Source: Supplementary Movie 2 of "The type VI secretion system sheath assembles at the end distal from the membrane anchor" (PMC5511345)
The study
The authors treat Vibrio cholerae with ampicillin, which blocks cell wall synthesis and turns the rod-shaped cells into spheroplasts, and use live fluorescence imaging to study the T6SS sheath in them.

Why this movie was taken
To compare the T6SS in untreated cells and in cells exposed to 500 µg/ml ampicillin for different times. Cells are imaged on a 1% agarose LB pad. Left panel: merge of phase contrast, VipA-msfGFP (green, sheath subunit), ClpV-mCherry2 (red, ATPase that recycles sheath subunits) and HADA (peptidoglycan label; its merge colour is not stated, probably blue). Right panels, greyscale: VipA (top) and ClpV (bottom). Label at bottom left gives the treatment, from -Amp to +Amp-60min; number at top right is the example. Three examples per condition play one after another, each 5 min at 10 s per frame; the printed clock (min:sec) restarts with each. The frame count fits 12 series of 31 frames. Field 5 x 5 µm per the legend.

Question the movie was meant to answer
How do cell shape and the VipA and ClpV signals look and behave over time without ampicillin and after different exposure times?

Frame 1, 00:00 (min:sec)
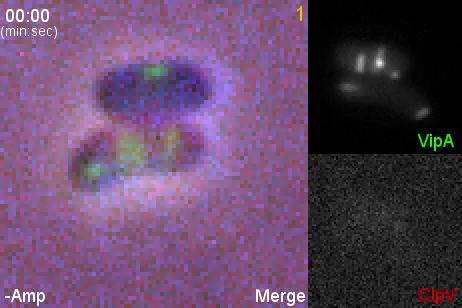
These Vibrio cholerae are untreated, and they have already assembled T6SS sheaths, giving the baseline for the ampicillin series. The T6SS works like a contractile spear gun: a membrane complex spanning both membranes and the peptidoglycan anchors a baseplate, from which VipA/VipB subunits polymerise around an Hcp tube across the cytoplasm. From other work, an extended sheath contracts to about half its length in less than 5 ms, driving the tube and its tip out of the cell; ClpV then binds the contracted sheath and uses ATP to disassemble it for reuse (PMC4632598). Ampicillin will block peptidoglycan crosslinking, so the experiment asks whether this machine still assembles, fires and recycles as the wall that sets cell shape, and that its anchor must cross, is lost.

The merge and the single-channel panels show different cells, so they must be read apart. The merge shows the walled form: one short rod, about 2 µm long, beside a second body that may be a dividing cell or two touching cells. In the VipA panel, one cell carries two transverse sheaths and a spot, and its neighbour a short sheath near each end, over a weak haze of probably unassembled subunits. ClpV is barely above noise, without clear foci, so no sheath is visibly being disassembled. One frame cannot separate extended from contracted sheaths.

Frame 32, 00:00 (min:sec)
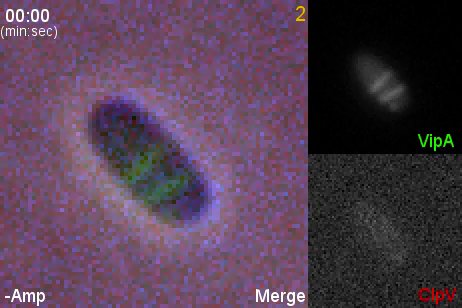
Untreated cells build, contract and dismantle T6SS sheaths within tens of seconds, so the baseline is a continuous cycle. In the VipA panel, the lower cell's short sheaths near the two ends are gone by about 00:50, with faint ClpV at both sites beforehand, so they were probably contracted sheaths being unfolded. Only diffuse VipA is left until about 03:00, when two new sheaths span the cell's width; they are still there at 05:00 without ClpV, as expected of extended, unfired machines.

The upper cell turns over faster. One of its transverse sheaths shortens and brightens by 00:30–00:40 with a ClpV focus on it and then disappears; others span the cell at 01:00–01:30. At 02:00 a compact VipA spot near one pole carries this cell's first strong ClpV focus. From 02:20 VipA collects into a bright structure near the other pole, and ClpV joins it from about 02:50 to 05:00. ClpV is dim throughout, so weak foci could be missed. The merge shows other cells, so I leave its ClpV patches out.

The second untreated example, a different cell, is a smooth rod with two parallel, probably extended sheaths crossing its width; its ClpV is diffuse, as expected before firing.

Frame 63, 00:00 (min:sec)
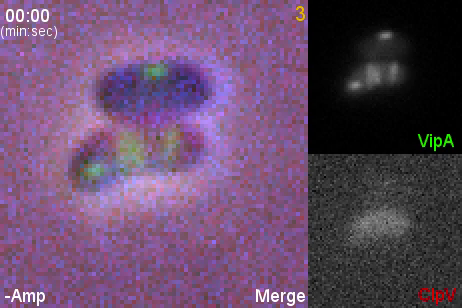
In this untreated cell, several T6SS machines go through the whole cycle in minutes, each on its own schedule, while the rod keeps its shape. Both starting sheaths are lost from their places by 00:30: one gives way at 00:20 to a bright VipA spot toward the nearer pole that carries a ClpV focus until 00:40, the other to compact spots by the opposite end. A sheath spans mid-cell again at 00:40–01:00, probably newly assembled, and is shorter and brighter at 01:10. A new sheath near one pole gives the clearest sequence: it crosses the cell from about 00:40 to 02:20, is a short, bright focus with ClpV at 02:30, and its VipA fades while ClpV stays on it until 03:20. It probably fired and was then unfolded by ClpV. Diffuse VipA stands out as sheaths disappear, consistent with subunit release. From 03:10 VipA gathers at the other pole and brightens, and faint ClpV joins it by 05:00.

The third example shows touching cells: one has a single peripheral VipA spot, while its neighbour has a spot, two broad transverse structures and stronger, unfocused ClpV, perhaps reflecting different ClpV levels. Its panels fit its merge, and the merge is the one that also accompanied the first example, so that earlier merge belongs to this pair.

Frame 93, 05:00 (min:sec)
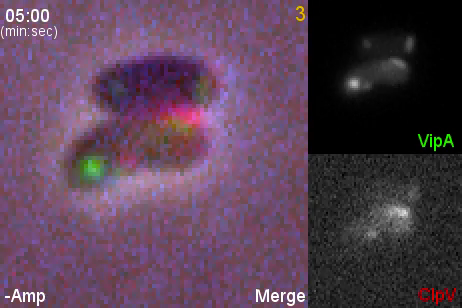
These untreated neighbours turn over their T6SS sheaths out of step, with ClpV arriving in bursts as single machines are recycled. In the lower cell, ClpV forms foci from 00:10, strongest at 01:00, spreads out by 01:30, then concentrates beside a transverse sheath at 02:10–02:50. An oblique sheath lengthens from about 03:20; from 04:10 it shortens and brightens with strong ClpV on the end by the neighbouring cell, as expected of contraction and unfolding. By 05:00 only a curved VipA remnant with ClpV lies where the cells touch. Most other sheaths are gone and diffuse VipA has risen since 04:30, consistent with subunit release. The polar VipA spot lasts throughout and brightens without a lasting ClpV focus, so it may be a sheath seen end-on or an aggregate.

The upper cell loses its first spot by 00:30 and builds a sheath from 00:50. At 02:10–02:30 this is shorter and much brighter, with a small rise in ClpV, and by 02:40 it has given way to a thin, straight sheath that lasts to 04:50. The first probably contracted and was dismantled while the second stayed extended. By 05:00 a shorter structure sits at that pole with faint ClpV, suggesting the second has fired too. Both cells remain rods, completing the walled baseline.

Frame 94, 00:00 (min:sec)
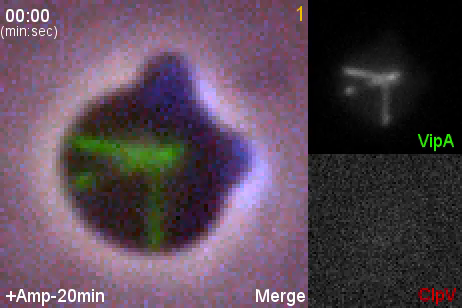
After 20 min in ampicillin this different cell has lost its rod shape, yet it still carries T6SS sheaths. Ampicillin blocks the crosslinking of new peptidoglycan while wall-cleaving enzymes keep working, so turgor has probably pushed the membrane out through the weakened side wall into a bulge. The body is now about 3 µm across, with two blunt corners where the presumed HADA signal is strongest. These are probably the old poles: in penicillin-treated V. cholerae, blebs usually start at midcell and lack HADA, while the poles keep it and are absorbed last (PMC4401780). The wall is therefore being lost unevenly.

VipA forms long, thin sheaths of roughly 1.5–2 µm, much longer than those spanning the untreated rods. Two reach the rounded edge and meet or overlap inside the cell, while a separate spot may be a short or end-on sheath. In other work sheaths grow until they meet the far side (PMC6745524), so a wider cell would allow longer ones. ClpV shows no foci, consistent with extended, unfired sheaths, although firing remains untested here.

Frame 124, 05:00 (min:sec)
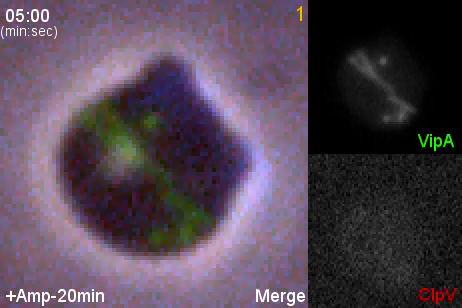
The bulged cell is still firing, recycling and rebuilding its T6SS sheaths, so 20 min of ampicillin has changed its shape without stopping the cycle. The sheath reaching the rounded edge holds at about 2 µm until 00:40; by 00:50 it is about 0.9 µm, brighter and still at that edge, with faint ClpV on it, as expected of contraction toward an anchored end. By 01:40 only a spot is left there. A second branch grows on the remaining sheath from 00:40.

By 02:30 a sheath, or several end to end, spans about 2.6 µm. ClpV lies along the thickened part nearest the branches, then from 02:40 to 03:20 in a focus partway along. By 04:10 the far segment is gone, ClpV dots the remainder and diffuse VipA has recovered from its low at about 03:10. Disassembly within the line suggests overlapping sheaths at different stages. By 05:00 VipA again crosses the cell, probably through reassembly from released subunits, and ClpV is diffuse.

The edge between the old poles has straightened, so the bulge is probably still absorbing them. The presumed HADA signal at one pole also fades, but untreated rods fade as much in 5 min while keeping their shape, so this is probably bleaching.

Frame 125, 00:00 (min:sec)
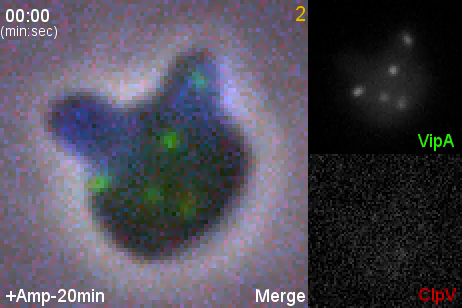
This second cell after 20 min in ampicillin, a different cell from the last, is losing its wall from the middle of the rod, and its T6SS is now mostly in compact spots. Both old poles survive as blunt horns about rod width, and the presumed HADA signal fills them but is weak or absent across the swollen body. This strengthens the earlier reading that stable polar wall holds its shape while the side wall gives way to turgor.

VipA forms five spots: one in a horn, one at the edge where the other horn meets the bulge, and three over the body. None is a long sheath like those in the previous cell, and a VipA haze fills the body, consistent with a pool of unassembled subunits. The spots could be young sheaths, contracted ones, sheaths seen end-on or aggregates. ClpV has no clear focus, only faint haze, so active disassembly is not evident; following their growth or loss should separate these.

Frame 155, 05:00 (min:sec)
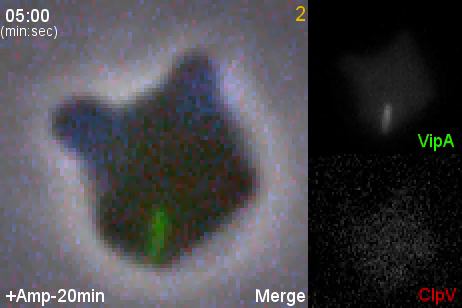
This wall-deficient cell recycles its T6SS sheaths within tens of seconds, then builds at least one more. One lower body spot gains ClpV at 00:10–00:20 and is gone by 00:30. Two central VipA structures at 00:30 are replaced by one brighter focus with faint ClpV at 00:40–00:50, probably by contraction, and this is gone by 01:20. The horn spot dims under a ClpV focus from 01:10 to 01:50 and has disappeared by 02:00. The clearest event is in the bulge: a line of VipA up to about 1.8 µm long at 02:10 is, by 02:20, a compact body of about 0.7 µm with the strongest ClpV focus of the sequence, and it has gone by 02:40. It probably contracted and was unfolded within about 20 s. The horn, which kept its wall, and the swollen body both support recycling.

Two VipA spots then come and go by 03:30 with little clear ClpV. From 04:00 a short VipA rod grows at the rim farthest from the horns; it is still there at 05:00, about 0.9 µm long and without a ClpV focus, so it is probably a new, unfired sheath. Diffuse ClpV now fills the body. The bulge has become more angular, perhaps because remaining wall yields unevenly, although the horns survive.

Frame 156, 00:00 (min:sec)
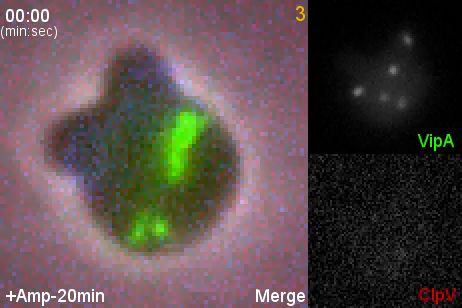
A third cell after 20 min in ampicillin, not a continuation of the last, shows the same uneven wall failure: two blunt horns, probably the old poles, still stand out from a rounded, swollen body, with the presumed HADA signal faint and mostly toward the horns. All three cells at this exposure have bulged from the side wall while the poles hold, so this appears to be a common early stage of spheroplast formation.

The cell carries a bright VipA sheath about 1.2 µm long, running inward from the bulge's rim and ending short of the far side, plus two VipA spots near the opposite rim. The sheath could be growing, extended or already contracted, and its thicker rim end may be two overlapping sheaths. The merge has no clear ClpV focus on it, so disassembly is not evident. The greyscale VipA panel repeats the previous cell's opening five-spot pattern, so I leave those panels out here.

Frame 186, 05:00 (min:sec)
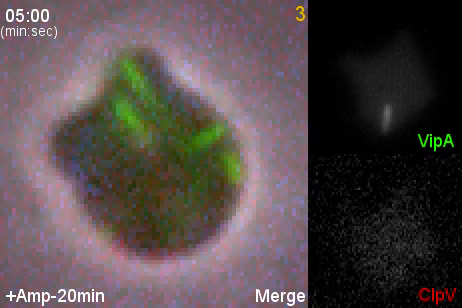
The swollen cell keeps its T6SS cycle running, with several sheaths out of step. A sheath running inward from the flank below one horn starts at about 01:00 and is roughly 1.8–2 µm long by 01:40. At 01:40–01:50 a short VipA body near the opposite rim brightens and gains ClpV, and by 02:00 a bright body of the same kind lies against the inner end of the long sheath. It is probably one contracted sheath that came loose and drifted inward; it is strongly ClpV-bound at 02:20 and gone by 02:40, so ClpV probably unfolded it. The long sheath still spans about 1.9 µm at 03:30, but by 03:40 it is about 1.2 µm, brighter and thicker. Its flank end holds while the inner end has retracted, as expected of contraction toward an anchored baseplate. ClpV then tinges it, and it has gone by 04:40.

Assembly continues meanwhile: a sheath from the other horn's tip persists from 01:20, and a short VipA structure beside it appears at 03:00 and lengthens by about half by 05:00, probably by polymerisation. Horn and bulge can therefore both hold sheaths. The horns are blunter, suggesting their wall is now yielding. The greyscale panels still repeat the previous cell's sequence, so this reading rests on the merge.

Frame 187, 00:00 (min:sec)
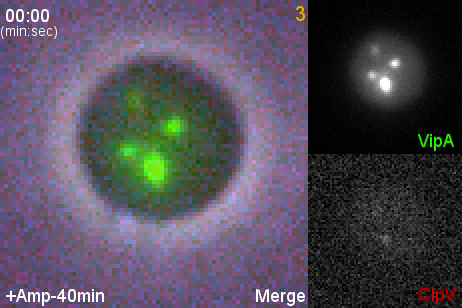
After 40 min in ampicillin, this different cell has become a spheroplast that still holds VipA structures, with ClpV engaging at least one of them. It is nearly round, about 2.6 µm across, with no horns left and no clear presumed HADA signal along its edge. Peptidoglycan at the old poles has therefore probably failed too, leaving turgor and membrane tension to round the cell, although weak labelling or bleaching could hide residual wall.

VipA forms four compact spots of unequal brightness over a diffuse pool, with no long sheath. The brightest, about 0.6 µm long, carries a faint ClpV focus, consistent with a contracted sheath starting to be unfolded; here the greyscale panels match the merge, so the overlap is credible. The three other spots lack ClpV foci and could be young sheaths, contracted ones, sheaths seen end-on from the membrane above or below, or aggregates. Whether this spheroplast still assembles and fires sheaths remains open.

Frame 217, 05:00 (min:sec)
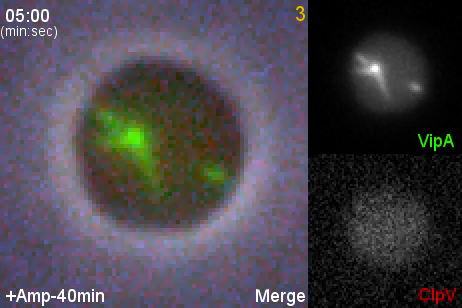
The spheroplast still assembles, contracts and recycles T6SS sheaths, so losing the rod shape and most of its detectable wall has not stopped the cycle. A thin sheath near one rim at 00:30–00:40 is gone by 01:10, and from about 01:20 another grows from nearly the same site. By 01:50 this new straight sheath spans most of the cell, about 2.4 µm long, while a compact VipA structure beside it carries a strong ClpV focus. The long sheath holds until 02:10. At 02:20–02:30 its place is taken by a straight structure of about 1.5–1.8 µm with ClpV along its whole length. The shortening and ClpV binding suggest it is the same sheath after contraction; its different angle and distance from the rim suggest it came off its anchor, although a separate sheath is possible. By 02:40 it is a compact ClpV-bound spot, and by 02:50 it has gone, so unfolding took about half a minute.

At 03:20 ClpV marks three other sites, probably sheaths being unfolded. VipA appears at the opposite rim by 03:50, and by 05:00 sheaths meet or overlap at a bright node while ClpV is diffuse, consistent with reassembly. Some residual peptidoglycan could still support anchoring.

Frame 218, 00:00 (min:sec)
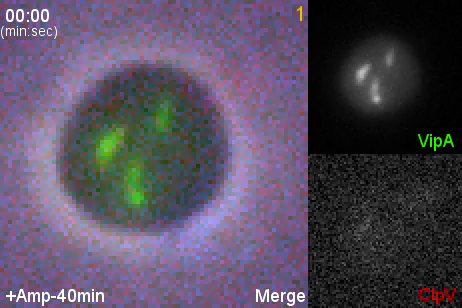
This is a different cell after 40 min in ampicillin, so nothing here continues the last sequence. It too has become a spheroplast, about 2.8 µm across with no horns, which strengthens the idea that by this stage the wall at the old poles usually no longer holds its shape. The presumed HADA signal is a little stronger just outside one flank, possibly residual peptidoglycan, but it coincides with the phase halo.

The cell carries three separate VipA structures, about 0.5 to 0.75 µm long, over a diffuse VipA pool. All end short of the visible rim, so any anchored ones probably attach to membrane above or below the focal plane. The thickest and brightest has a trace of ClpV barely above noise, consistent with a contracted sheath beginning to be unfolded. The other two lack ClpV foci: they could be growing, tilted or newly contracted sheaths, and the lower one's brighter end could mark overlap. Only their later growth or loss can show whether they are active.

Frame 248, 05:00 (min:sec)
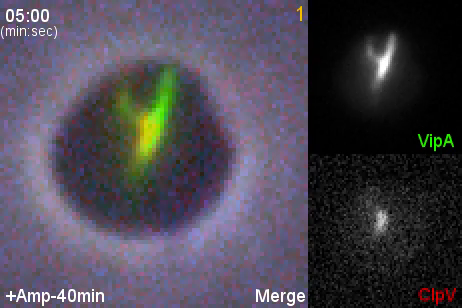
This spheroplast builds many T6SS sheaths at once and then recycles them in succession, so a second cell at 40 min shows the cycle surviving loss of rod shape. The opening VipA structure with a trace of ClpV is soon lost: by 00:20 only a compact, ClpV-rich spot remains and by 00:30 nothing, supporting my reading that it was contracted. Two converging sheaths and one reaching the rim have appeared by 00:50, and by 02:00 a sheath about 2.5 µm long crosses much of the interior. More sheaths reach the opposite rim by 02:30. Diffuse VipA falls by about a fifth by then and continues down, while total VipA drops only slightly, so polymerisation is probably draining the subunit pool.

The long sheath fires first: at 02:20 it is about 1.9 µm, brighter and lined with ClpV, and by 02:50 only about 1 µm is left under a strong ClpV focus. ClpV then gathers on the group at the opposite rim at 03:10–03:20, and from 03:40 on a shortened sheath that becomes clear of the rim and is gone by 04:20. By 05:00 the far group has gone too. Strong ClpV marks a thick VipA segment, probably contracted, joined to or overlapping a thinner one that reaches the rim. The cell becomes angular, perhaps because sheaths push on its softened envelope or residual wall yields unevenly.

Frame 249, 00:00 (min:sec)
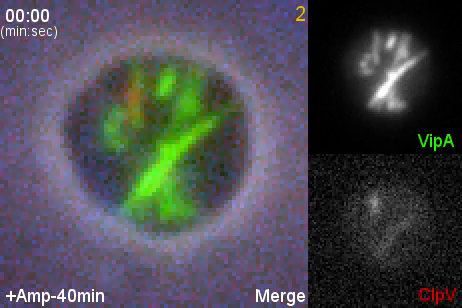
This is another cell after 40 min in ampicillin, so nothing carries over from the last one. It has put much of its VipA into sheaths while already dismantling one. The spheroplast is about 3 µm across with no horns or clear presumed HADA rim, so loss of the poles' shaping wall is common at this stage.

A VipA sheath runs almost from rim to rim, about 2.5 µm long and thicker along one half, probably where two sheaths overlap. Its length fits an extended sheath grown until it neared the far side. The faint ClpV line along it could be weak binding or VipA bleed-through, so I would not call it disassembly. The clear ClpV focus instead lies on a dim, elongated VipA structure near the opposite rim, consistent with a contracted sheath largely unfolded. The other VipA spots, a curved cluster and a fan at the rim cannot yet be staged.

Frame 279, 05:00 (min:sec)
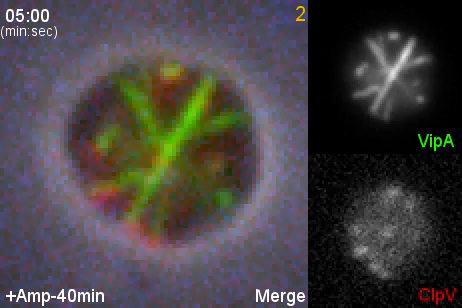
This spheroplast repeatedly fires and rebuilds T6SS sheaths along nearly the same track, while ClpV recycles other machines around the cell. The opening ClpV-marked VipA structure has gone by 00:20, supporting nearly complete unfolding. The rim-to-rim sheath contracts within the first 10 s: at 00:10 it is about 1.7 µm, thick and lined with ClpV, and still reaches the rim it started from. So the faint ClpV line on it was probably real. ClpV breaks into foci along it by 00:30. At 00:50 another thick, ClpV-bound segment lies on the half toward the other rim, and by 01:50 a long sheath crosses the cell again.

A side sheath meeting it grows to the rim by 01:50, takes up ClpV along its length at 02:30 and has shortened or broken up by 03:00. By 03:50 the same half of the main line is thick and rich in ClpV, while a thin VipA line continues beyond it. Probably one sheath contracted alongside another still extended. By 05:00 the ClpV-bound segment is gone and VipA spans about 2.7 µm. A stable anchor could refire here, but neighbouring machines are possible.

Elsewhere, a bright VipA spot gains ClpV at 03:10–03:20 and vanishes by 04:10. Several ClpV foci now mark the rim. All three 40 min cells therefore recycle sheaths.

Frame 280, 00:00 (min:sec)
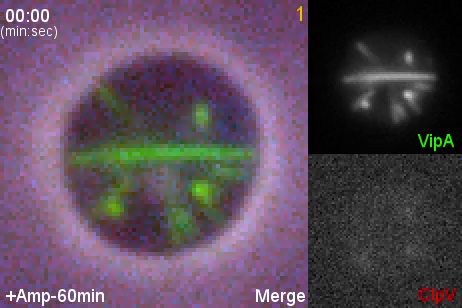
After 60 min in ampicillin, this different cell is a smooth, round spheroplast that still carries many T6SS sheaths. It is about 3.2 µm across, with no horns and no clear presumed HADA rim, as expected if turgor and membrane tension now set its shape. Some unlabelled or faint residual wall could remain.

VipA forms a line about 3 µm long from rim to rim, the longest so far, fitting the idea that cell width limits sheath length. Its thicker middle and slightly offset end suggest two overlapping extended sheaths, perhaps from opposite sides. A thin, oblique VipA sheath starts at another part of the rim. Diffuse VipA is low, so much of the visible pool is probably polymerised.

Three compact VipA spots coincide with ClpV patches barely above noise, while the long line has none. The spots may be contracted sheaths starting to be unfolded, but sheaths seen end-on and bleed-through remain possible. Firing and recycling at this exposure are still untested.

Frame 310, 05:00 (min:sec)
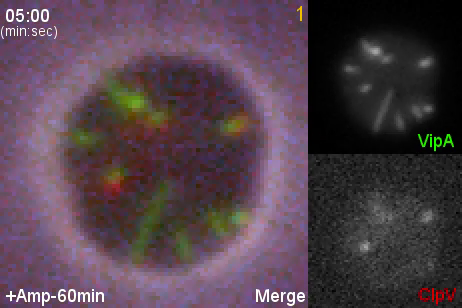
After 60 min in ampicillin, this round spheroplast still contracts, recycles and rebuilds T6SS sheaths. The rim-to-rim VipA line persists at about 3 µm until 01:20, but by 01:30 it has become a segment of about 1.8 µm, brighter by roughly half, and from 01:40 ClpV lies along it. Shortening to about 60% with the same subunits packed more densely fits contraction, although overlapping sheaths may have contracted together. ClpV arrives only after the shortening, so it does not cause it. Both ends now lie clear of the rim, so the sheath may have left its anchor. By 02:30 it is nearly gone, consistent with unfolding by ClpV in under a minute.

A new oblique sheath grows from 01:50 and crosses much of the cell by 02:50; at 03:20 a short, ClpV-rich remnant lies near its inner end, and by 04:10 mainly compact structures remain and more of the VipA is diffuse. One VipA spot stays in place from about 01:00 without a lasting ClpV focus, then gains a strong one at 05:00. It was probably an extended sheath seen end-on that fired late. Another VipA sheath, about 1.3 µm long, now reaches inward from the rim, consistent with reassembly from released subunits.

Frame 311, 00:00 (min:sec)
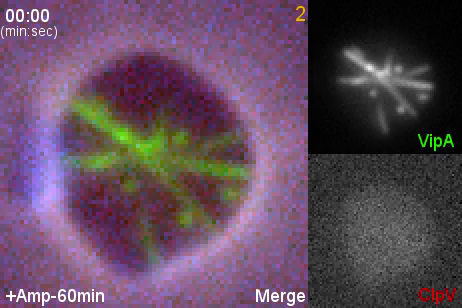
This is a second, different cell after 60 min in ampicillin, and it holds an unusually large set of assembled T6SS sheaths with no sign yet of disassembly. ClpV fills the spheroplast diffusely without foci, so most of these VipA structures are probably extended and unfired, although a very recent contraction would not yet have gathered ClpV.

Several thin sheaths reach different parts of the rim and converge near the middle, as expected if they grew inward from baseplates around the envelope. One VipA line crosses about 3 µm, but its bright half and dimmer continuation suggest overlapping or bundled sheaths. At least four compact spots also lack ClpV foci, which favours sheaths seen end-on, although young sheaths or aggregates are possible.

The cell is less round than the previous one, tapering at one end. Presumed HADA signal is concentrated outside one flattened flank, perhaps residual or partly shed peptidoglycan, so wall loss may be incomplete here.

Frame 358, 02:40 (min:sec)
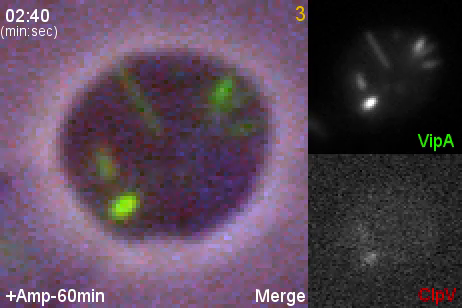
Both 60 min spheroplasts still recycle their T6SS sheaths, although they differ in how many they carry. In the crowded second cell, ClpV stays diffuse until 00:40, lines one of the long sheaths at 00:50, and by 01:10–01:20 forms three strong foci along the converging sheaths. The brightest lies on a shortened, thickened VipA segment clear of the rim, which supports my reading that the opening sheaths were mostly unfired. That segment shrinks to a ClpV-bound spot and is gone by 02:30. From 03:20 another VipA line with ClpV along it crosses the middle and breaks up by 04:30. By 05:00 few long sheaths remain; a thin one in the tapered end outlasts every round, so neighbouring machines fire independently.

The third, different cell is rounder, with fewer sheaths and weaker ClpV. Its brightest VipA sheath reaches about 1.2 µm inward from the rim and forks from 00:40, probably as two overlapping sheaths. At 02:20 the fork has separated, and by 02:40 the main part is a brighter, 0.5–0.6 µm body near the rim with a ClpV focus, as expected of contraction toward an anchored baseplate. A dim neighbour with faint ClpV may be the other branch, partly unfolded. A thin new sheath extends from another part of the rim since about 02:10, so assembly continues too.

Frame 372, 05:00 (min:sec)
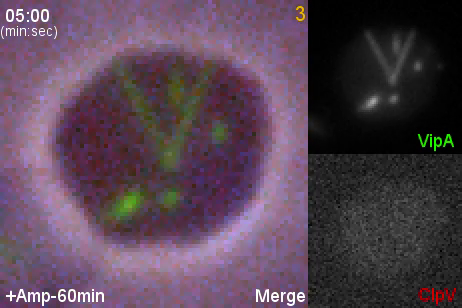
This last spheroplast finishes one round of T6SS recycling and puts its subunits into new sheaths. The ClpV-bound VipA body fades to a remnant at the rim by 03:30, when a new oblique segment already lies beside it; that segment stays to 05:00 with ClpV gone from it after 03:40. The dim neighbour is almost gone by 03:00, supporting partial unfolding. The opposite cluster gains ClpV from 03:10 and is largely lost by 03:50.

The thin sheath grows from about 1.3 to 1.8 µm between 02:40 and 03:00, then nearly stops in the cell interior and stays extended. This qualifies my idea that cell width sets sheath length: it may have met membrane above or below focus, or growth ended otherwise. In other work TagA at the membrane stops polymerisation when a sheath reaches the opposite side, and loss of TssA from the growing end can stall it earlier (PMC6745524). A second sheath, short at 04:10, reaches about 1.7 µm by 05:00 and appears to meet the first at its tip. ClpV is then diffuse, as expected between firings.

Every example, untreated or treated, thus shows sheath turnover, although residual peptidoglycan could still anchor these machines.

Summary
The T6SS is a reusable contractile machine: VipA-containing sheaths polymerise from envelope-anchored baseplates, contract, and are disassembled by ClpV so the subunits can be reused. Untreated cells stay rods throughout, with mostly short transverse sheaths; one spans the cell until 02:20, is short and ClpV-bound at 02:30, and has gone by 03:30. After 20 min in ampicillin, the side wall has given way into a bulge while the old poles persist as blunt corners or horns. Sheaths still cycle: one of about 2 µm shortens to 0.9 µm between 00:40 and 00:50, with its edge end held.

At 40 min the cells are rounded, without horns. A sheath of about 2.4 µm holds to 02:10, is about 1.5 µm and lined with ClpV at 02:30, and is gone by 02:50. At 60 min, a line of 3 µm persists to 01:20, is 1.8 µm and brighter at 01:30, gains ClpV from 01:40, and is nearly gone by 02:30. The last cell lengthens a new sheath to about 1.8 µm by 03:00, and two meet at 05:00.

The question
The movie answers this clearly for shape and for continued sheath turnover. Cells go from rods (-Amp, 00:00) to bulges with surviving poles (20 min, 05:00) to rounded spheroplasts (40 and 60 min). VipA goes from short transverse sheaths to longer, variously oriented ones, often several at once (40 min, example 2, 05:00). ClpV alternates between diffuse signal and foci on shortened sheaths that then vanish, in every condition.

It answers only partly beyond that. With three examples per condition and no counts, rates cannot be compared. Contraction itself is faster than the 10 s interval, and secretion is not measured. The presumed HADA signal fades even in untreated rods, so its loss during a series does not show wall loss, and residual wall remains possible. The merge of untreated example 1 repeats example 3, and the single-channel panels of 20 min example 3 repeat example 2, so neither of those two examples has matching merge and single-channel views.

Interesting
The old poles outlast the side wall at 20 min, and a horn still recycles a sheath. This agrees with earlier work on penicillin-treated V. cholerae, where blebs start at midcell without HADA and the poles are absorbed last (PMC4401780). That work suggests the division amidase AmiB makes the first cut, so poles may last because cutting starts far from them, or because their peptidoglycan turns over slowly. I am confident of the shape, less of the cause. Imaging single cells through the first 40 min, with and without AmiB and with HADA added before treatment, would help.

Sheaths lengthen in wider cells, but one stops at about 1.8 µm in the interior. Growth may end at a membrane out of focus, where TagA is known to stop it (PMC6745524), or when the growing end loses TssA or subunits run short. In one 40 min cell diffuse VipA fell by about two fifths as sheaths multiplied, so the pool may matter. My confidence is moderate, since overlap or tilt can mislead. Three-dimensional imaging across cell widths and VipA/VipB levels would separate these.

Some contracted sheaths lie clear of the rim (60 min, 01:30), whereas others stay beside it. Wall loss may weaken the hold of sheath on baseplate or of the complex on the envelope. Confidence is low, because detachment may be normal and anchors may lie out of focus. Two-colour imaging of sheath with baseplate and membrane complex, in rods and spheroplasts, would show which link breaks.

